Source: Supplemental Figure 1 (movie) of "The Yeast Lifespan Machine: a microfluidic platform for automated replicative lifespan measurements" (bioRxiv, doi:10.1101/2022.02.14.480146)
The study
The authors build a 24-channel PDMS microfluidic device, with automated imaging and computer vision, to count how many daughters individual budding yeast (Saccharomyces cerevisiae) mother cells produce. Each channel holds about 850 small PDMS "catchers" intended to hold a mother cell under a constant flow of medium.

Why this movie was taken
To follow the originally loaded cells in the catchers. Cells were permanently labelled with NHS-rhodamine (magenta) just before loading; cells born in the device are unlabelled. Grey is the transmitted-light image, which also shows the catcher outlines. Left: part of the catcher array. Right: enlarged view of the catcher in the yellow box. The strain is a haploid of BY background; the exact genotype and medium for this movie are not stated. 30 °C, 40x air objective. The printed clock (hours:minutes) runs from 00:00 to 57:15, about 15 min per frame. No scale bar.

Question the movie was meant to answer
What happens over time to the original cells and to the cells born in the device, in the boxed catcher and across the array?

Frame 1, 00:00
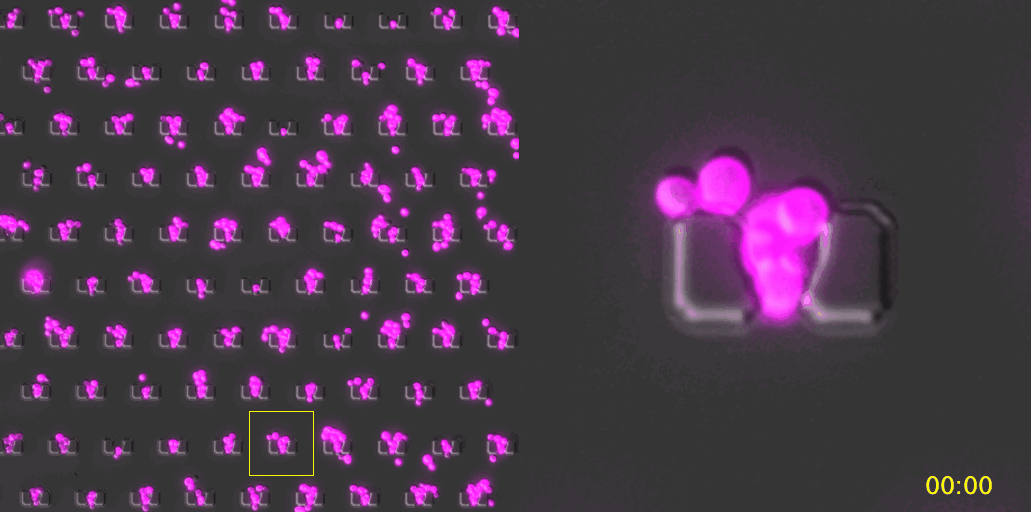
The system is a population of haploid budding yeast just loaded into the catchers, where nearly every catcher holds at least one labelled founder and many hold clusters. NHS-rhodamine bonds covalently to amines, mainly on cell-wall proteins. Budding yeast builds each daughter's wall largely from new material, so a mother should keep her label while buds formed in the device emerge dark. The label therefore marks original cells, whatever their position.

Each mother normally grows a bud, passes it a nucleus and organelles, and separates from it by septation, roughly every 1.5 hours in rich medium. She can do this only a limited number of times, typically 20–30 in wild type, before she stops dividing and dies. Counting those divisions requires the same mother to stay in place while flow removes her daughters, and the movie tests whether she does.

In the boxed catcher, several labelled cells pack the funnel down to its narrow outlet, and two more, one large and one small, sit on its shoulder. The small one could be a bud made before staining or a separate young cell. No unlabelled cell is evident, as expected at time zero. The founders are crowded, so they will probably compete with one another and with their daughters for the space.

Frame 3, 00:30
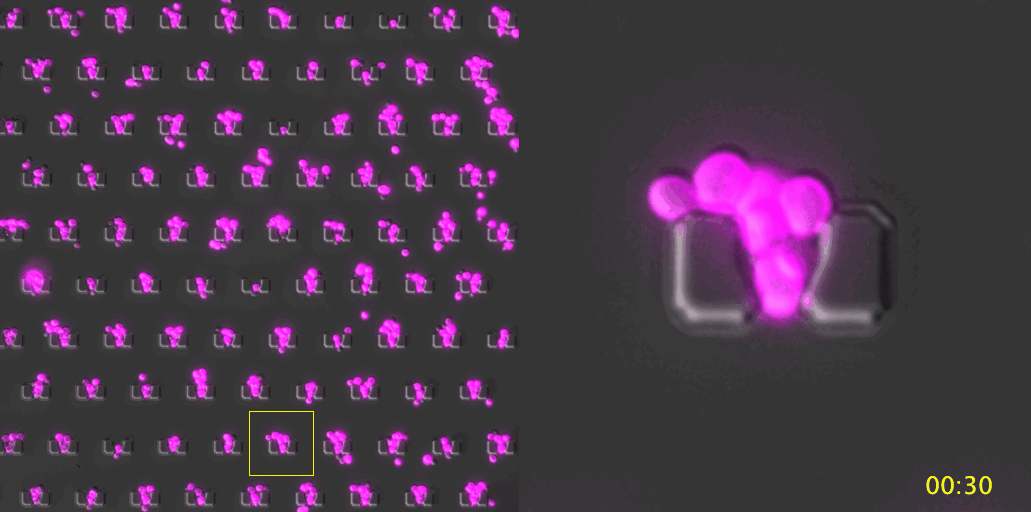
The founders are rearranging within their crowded catcher, but no cell born in the device can be recognised yet. The packing barely changes over the first 15 minutes. The upper cells of the plug then shift together, spreading up and across the funnel mouth to meet the large shoulder cell, and a space opens between the mouth cells and those that stay wedged at the outlet. Such a quick slip probably means that a small push from cell growth, or drag from the flow, released cells that had been jammed together; the frames cannot separate these causes.

Half an hour is only about a third of a typical rich-medium cell cycle, so few founders would have completed a new bud, and small dark buds could be hidden by the label's glare. The small shoulder cell still touches its larger neighbour, leaving both earlier readings open.

Across the array, several clusters have lost or shifted labelled cells, including the catcher beside the boxed one, so loosely held founders are already moving with the flow.

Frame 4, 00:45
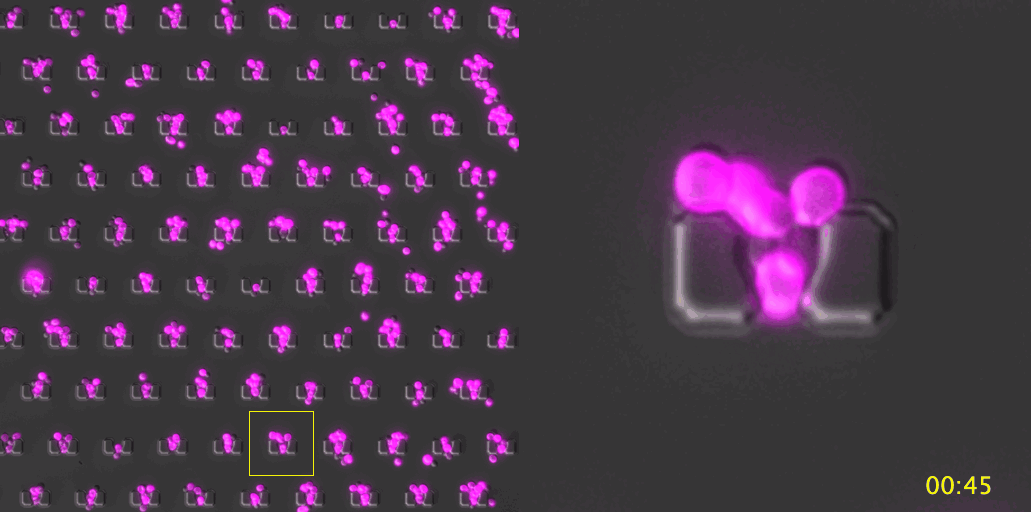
The founders in the boxed catcher are sorting into held and loose cells. The small shoulder cell has gone within one frame while its large neighbour remains, shifted toward the catcher's outer edge. It was therefore not, or no longer, joined to that neighbour: either a separate cell or a bud that had finished septation. Flow probably carried it off.

The mouth cells have lifted away from the wedged founder, which barely moves, and the gap above it is now complete. If flow enters at the mouth, as the funnel suggests, drag alone should press these cells inward. Growth of a bud between them could push them out, though deflected flow or release of a jam would also fit. The gap and the mouth cluster's inner end look faintly filled, but glare prevents calling either an unlabelled daughter.

Elsewhere, a few clusters gain labelled cells as others shift, so a labelled occupant is not necessarily the founder first caught there.

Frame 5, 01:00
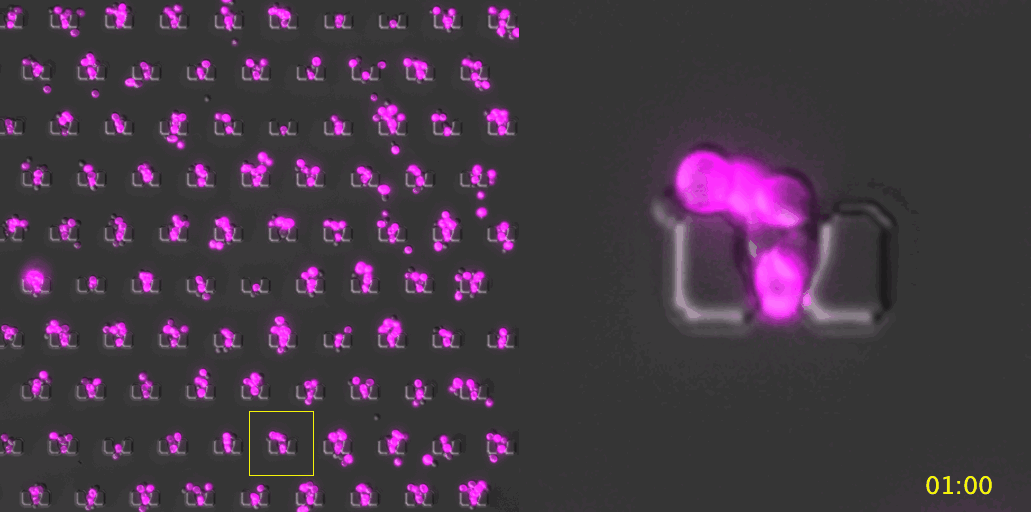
The founders in the boxed catcher now show their first likely daughter, while all the larger labelled cells stay. A small body without rhodamine stands at the catcher's outer corner, against the large shoulder founder, where nothing was visible at 00:45. Its dark wall, small size and position suggest a bud built after staining; one hour is enough for a founder that was already early in her cycle to make one.

The large shoulder founder keeps her perch and the middle mouth founder stays beside her. The founder on the opposite side of the mouth slides inward to join them. She is much dimmer than her neighbours, but she is as large as before and clearly carries rhodamine, so she is probably a weakly stained founder who looked brighter at first partly because of her neighbours' glare, rather than a new daughter.

The wedged founder stays put. Faint outlines in the gap above it hint at another unlabelled bud, still unconfirmed. Across the array, small unlabelled bodies begin to stand out beside several clusters, which continue to lose and gain labelled cells.

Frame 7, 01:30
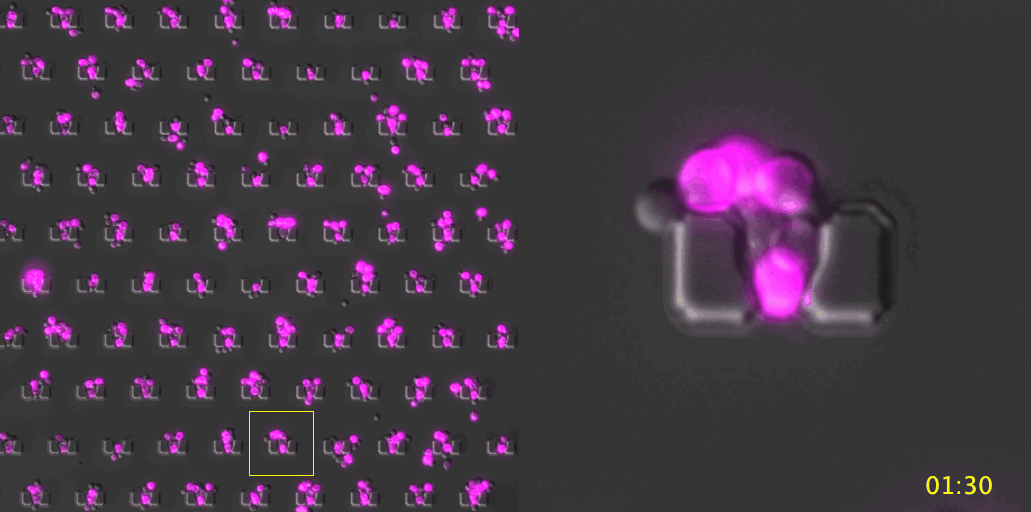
The founders in the boxed catcher are now clearly building daughters. The rounded body without rhodamine at the catcher's outer corner has swollen steadily since 01:00 against the large shoulder founder. Growth in place suggests a bud rather than a cell caught from the flow: its mother is probably delivering membrane and wall material into it, so its new wall lacks dye. The bud lies outside the funnel, so flow could remove it after septation.

Pale bodies with clearer outlines also fill the gap above the wedged founder, probably one or two more daughters, though their mothers are uncertain. The gap widens and the middle mouth founder rides higher while the wedged one stays put, favouring growth from within as the outward push.

The weakly stained founder at the inner end of the mouth cluster hardly changes size, as expected of a full-grown cell rather than a growing bud. Across the array, several clusters lose more labelled cells.

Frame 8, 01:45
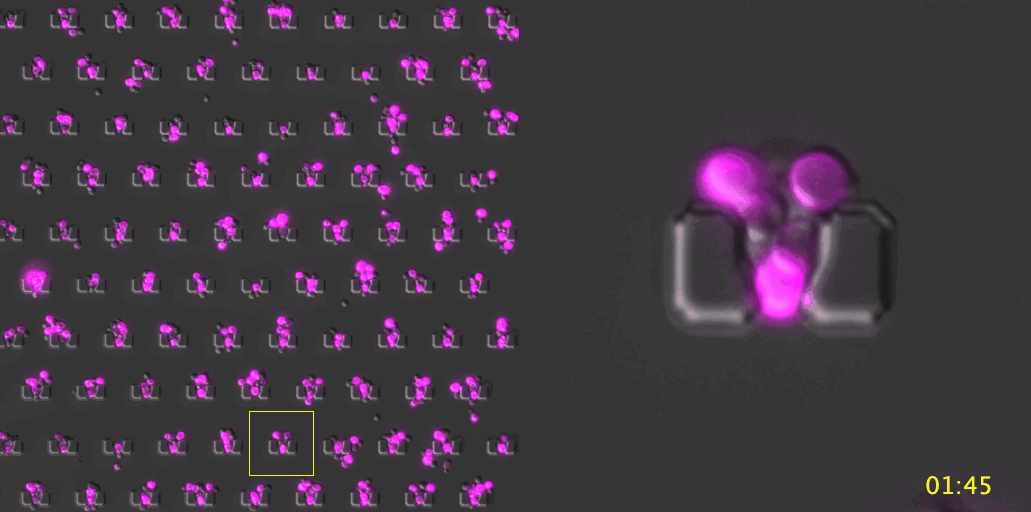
The boxed catcher has just lost a dividing founder's place. The large shoulder founder and the unlabelled bud against her at the outer corner disappear within the same 15 minutes. They probably left together, the bud still joined to its mother and adding drag outside the funnel. The bright founder that remains on that side looks soft-edged and oblong, as the middle founder did, which fits this. Alternatively, the bud had separated and its mother slid inward while the middle founder washed away. Either way, this is displacement rather than death, and it would cut short a lifespan count.

The weakly stained founder moves back onto the opposite shoulder and, clear of her neighbours, still carries rhodamine, brightest along one edge. With less glare, pale rounded bodies show between the two remaining mouth founders and above the wedged one, strengthening the case for daughters inside the funnel, although their mothers remain uncertain. The wedged founder stays put. Several other catchers also lose labelled cells.

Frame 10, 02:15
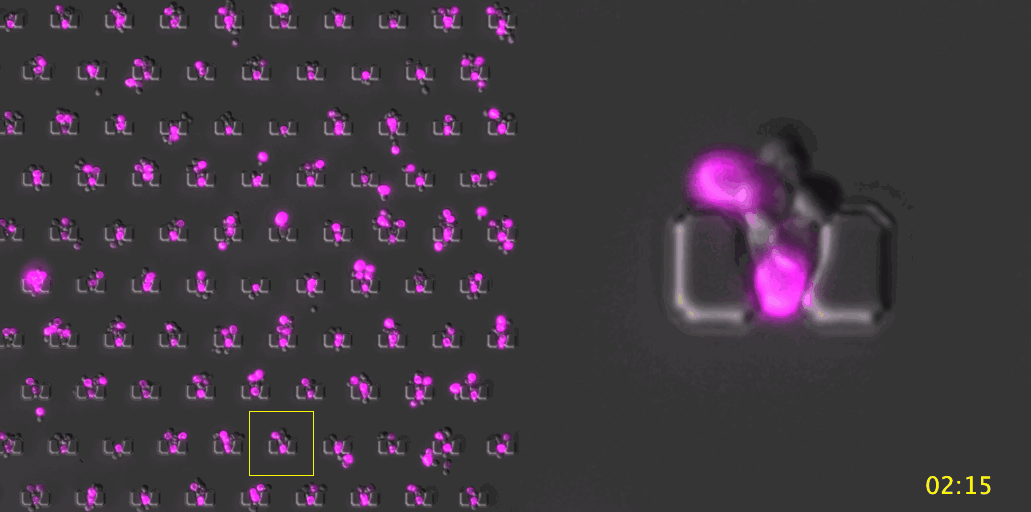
The boxed catcher is passing from its founders to cells born in the device. Between 01:45 and 02:00 the weakly stained founder disappears from the shoulder. Covalent dye would not fade from one cell in 15 minutes while its neighbours stay bright, so the cell itself left, probably pushed into the flow by daughters growing beneath it.

Rounded unlabelled cells now stand at the mouth, one near the vacated shoulder and another above the gap, and both persist at 02:15. They appear too large to have budded within one frame. Pale outlines and a faint shadow were already there at 01:45, so they are probably existing daughters shifted into view, although unlabelled cells caught from upstream are possible.

The last mouth founder edges slightly outward as the bodies beside it become more distinct, consistent with crowding from within. The wedged founder holds its place. Across the array, dark cells become more evident at several mouths while some labelled cells leave.

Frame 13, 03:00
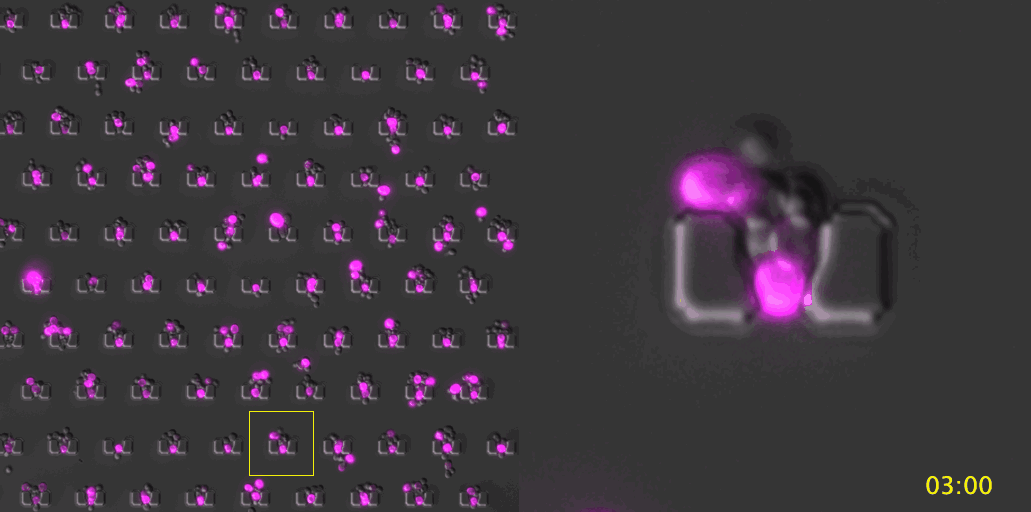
The boxed catcher is shedding daughters as well as founders. By 02:30 three well-grown unlabelled cells crown its mouth, the third having arrived on the far shoulder within one frame. That is too fast for a bud to grow from nothing, so it was probably pushed out of the funnel or caught from upstream. By 02:45 this group has largely gone, probably carried off by flow once its members were outside the funnel or no longer attached.

A faint shadow then appears beside the mouth founder and becomes a small, clear unlabelled body by 03:00. This may be her next bud, since small size and growth in place fit budding, although a trapped or shifted daughter is not excluded. Other unlabelled cells refill the mouth, suggesting that division inside keeps supplying cells.

The mouth founder edges farther onto the shoulder, while the wedged founder stays at the outlet beneath pale neighbours. Across the array, more catchers are losing labelled cells, often keeping only one near the outlet.

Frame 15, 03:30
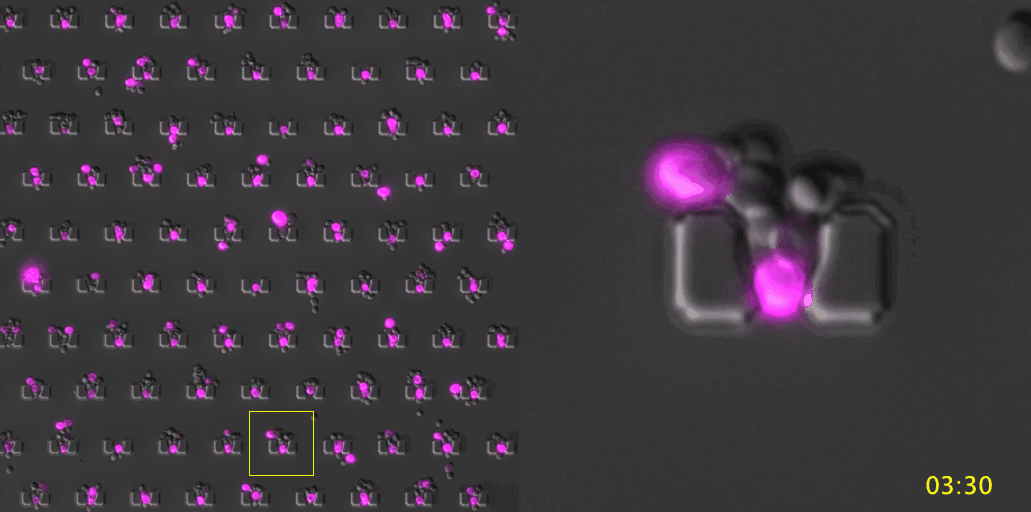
The crowd of daughters is steadily displacing the last mouth founder, which slides step by step toward the outer edge of her shoulder by 03:30. Unlabelled cells fill the space she leaves, so growth and division between her and the funnel are probably pushing her out, perhaps helped by deflected flow.

The small body beside her hardly moves as she withdraws. This weakens the 03:00 reading of it as her bud, although an enlarging bud would also increase their spacing, and pale outlines now overlap there. On the opposite side, an unlabelled cell rises out of the mouth and spreads onto the shoulder with another small body beside it, possibly a bud and thus a sign that device-born cells are dividing too.

The wedged founder stays fixed, held by the narrow outlet. An unlabelled cell appears in the open space upstream, showing that capture from elsewhere remains possible. Several other catchers lose labelled cells from their mouths.

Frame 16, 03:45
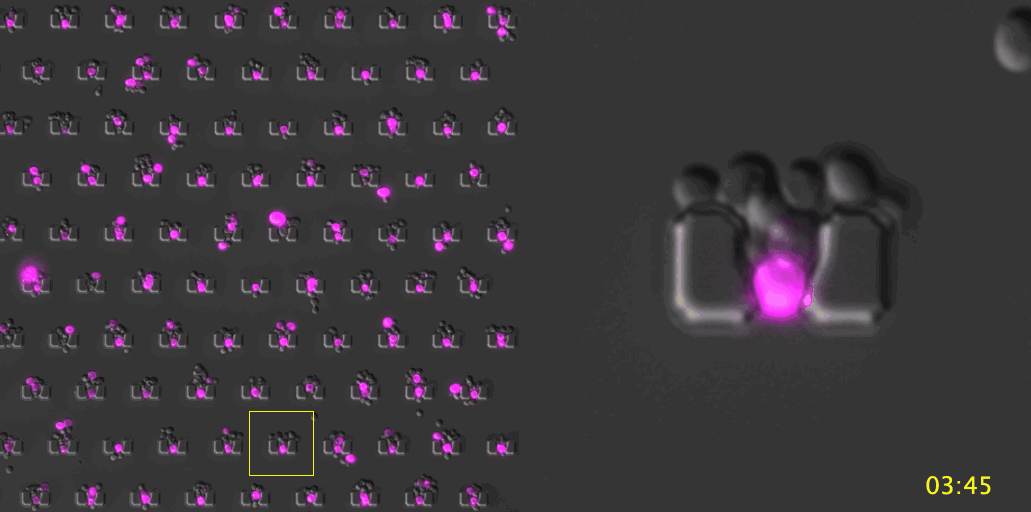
The daughters' takeover of the mouth is complete: the last mouth founder has left, and the wedged cell is the only brightly labelled founder in the boxed catcher. After her gradual slide outward, she disappears within one frame, probably swept away once crowding had pushed her beyond shelter. Again this is displacement, not death.

Four unlabelled cells now line the mouth and shoulders, one on the spot she vacated. It may be the small body that sat beside her, now shifted outward, which would mean that body was not attached to her. The cell on the opposite shoulder looks larger, with a smaller body at its outer side, possibly its bud.

The wedged founder does not move, so depth in the funnel continues to predict retention. The upstream unlabelled cell also stays put, so it is attached or sheltered rather than drifting, weakening the 03:30 use of it as evidence for capture. Several other catchers lose labelled mouth cells but keep those at the outlet.

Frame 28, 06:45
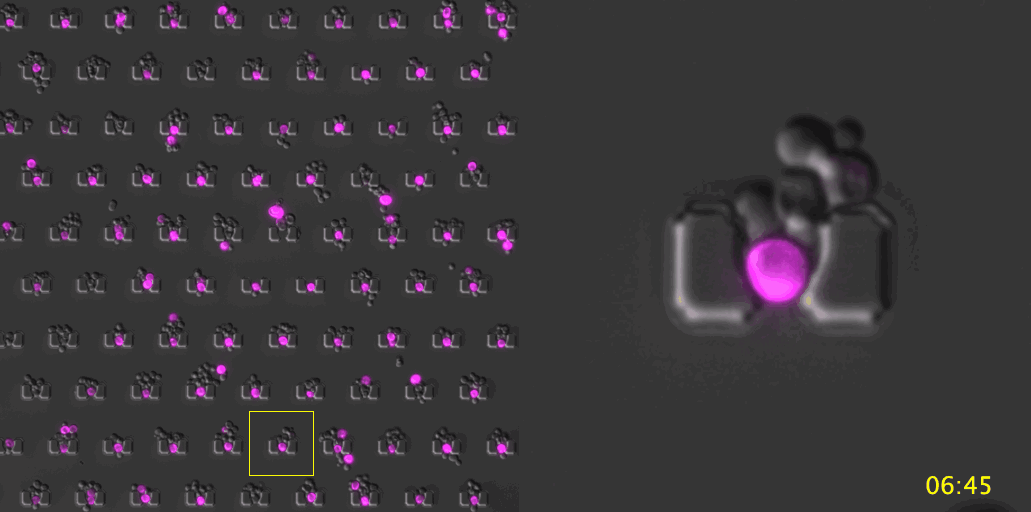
The boxed catcher repeatedly fills with device-born cells and sheds them, while its wedged founder keeps her place until she abruptly shifts. Unlabelled cells crowd the mouth and both shoulders by 04:15, then clear one shoulder by 04:45 and the other by 05:15. The mouth refills by 06:15, so division inside probably outpaces the space and flow removes whatever spills out.

One pale cell just above the wedged founder rises from the funnel onto the shoulder. It keeps a faint rhodamine rim away from her glare, so it is probably a weakly stained founder, or a bud whose wall was partly built at staining. At least one body I had read as an unlabelled daughter was therefore probably not one.

By 06:45 the wedged founder has moved up from the outlet and rounded, as a turgid cell does when released from a tight fit. A bud growing below or easing pressure above could have freed her; neither is visible. She is now less securely held. Several other catchers now hold only dark cells.

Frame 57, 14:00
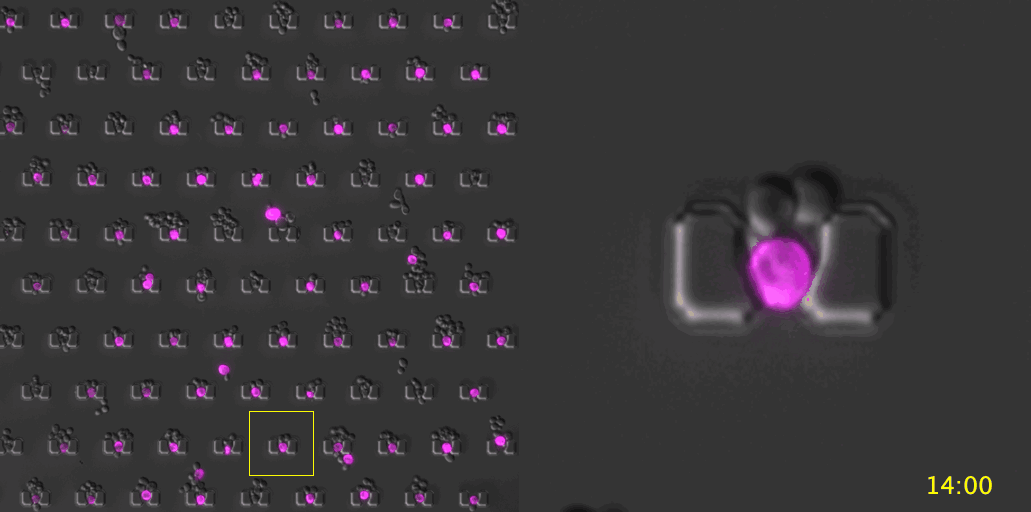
The boxed catcher now works nearly as designed: one founder stays at the outlet while the unlabelled cells above her turn over. The weakly stained cell is gone by 07:00, and only two dark cells stand above her by 08:00. They give way to a crowd across both shoulders by 09:15, a chain reaching upstream at 10:30, and only two again at 14:00. Budding probably supplies these cells and flow removes them, but no neck tying one to the founder is clear, so some may be granddaughters.

My 06:45 concern that she was less secure has not been borne out. She resettles slightly deeper and tapers toward the outlet, probably because the crowd and flow press her inward. Her rhodamine stays bright over many probable cell cycles, as expected if she keeps her old wall while buds build new ones.

Across the array, about 74 of the 95 catchers in view still hold label. Most remaining labelled cells sit singly near outlets and fewer lie at mouths, while the other catchers hold only dark cells or are empty. A few labelled cells cling outside, so depth favours retention without being its only cause.

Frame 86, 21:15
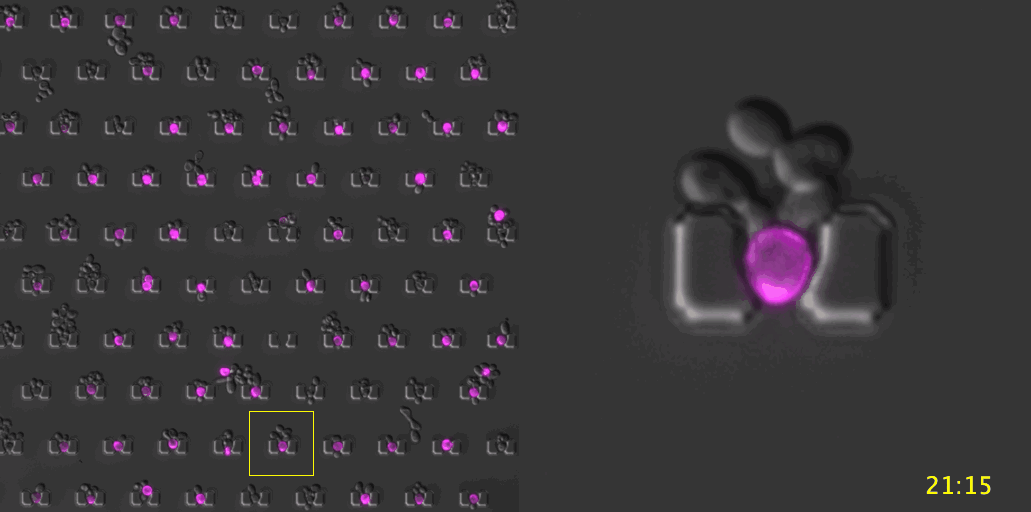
The founder is still held at the outlet at 21:15, while the dark cells above her repeatedly build up and clear, falling to about one at 15:15, 17:30 and 20:00. Small pale bodies touch her mouth-facing side at 16:30, 18:45 and 20:00, so she is probably still budding into the mouth, though no neck confirms it. By 21:15 five or so cells crowd above her, and two sources contribute. A second large dark cell is present at 20:15, too quickly to have grown there, so it was caught or shifted into view. A small body then appears above these cells at 20:30 and swells to full size by 21:15, probably the bud of a device-born cell.

Her rhodamine looks weaker toward the mouth and stays strong at the outlet end. Unlabelled wall laid down where she buds and enlarges could thin the label there, although tilt or focus may contribute.

Two rows upstream, a labelled founder still at her outlet at 18:45 is gone by 20:00, leaving an empty catcher. Depth therefore does not guarantee retention; whether she slipped through, was pulled out or died is not visible.

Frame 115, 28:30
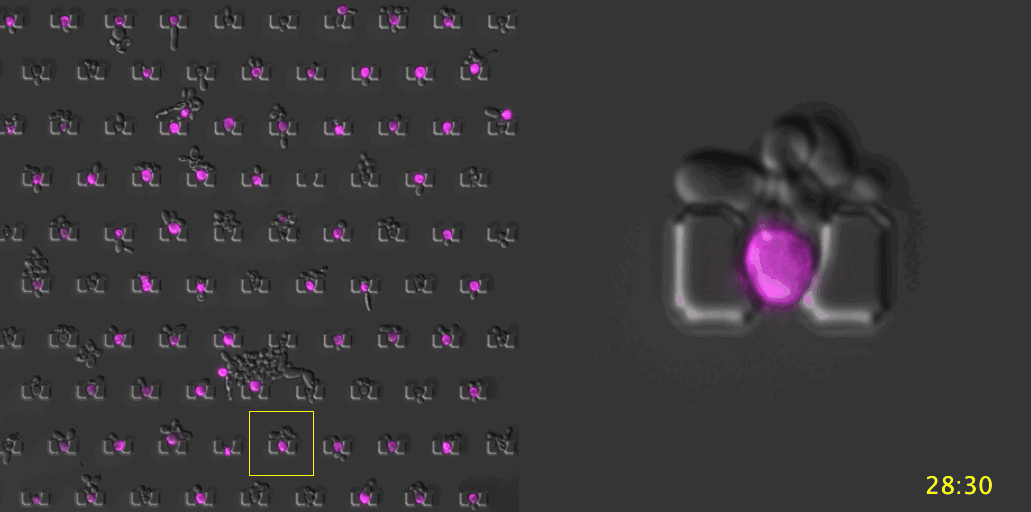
The wedged founder is probably still dividing, with a little over 28 hours enough for roughly 19 rich-medium cycles, close to a typical lifespan. The unlabelled crowd above her thins to one large cell and a small body at 25:00, then rebuilds to five or so by 28:30. The small body touches her mouth-facing side, and an oval cell occupies that place at 26:00. Growth in place makes this her likely daughter, though no neck is visible. Her strongest rhodamine shifts to the mouth side, then to one flank, so she probably turned or tilted; this weakens my 21:15 reading of new wall thinning the label there.

Elsewhere, long unlabelled cells extend through a few outlets, one lengthening from 22:30. Elongated daughters occur in some ageing mothers, though confinement could also shape them. One row above the box, unlabelled cells accumulate into a clump spanning neighbouring catchers, so growth or retention there outpaces washout. Another labelled outlet cell vanishes between 26:00 and 27:15, for unknown reasons.

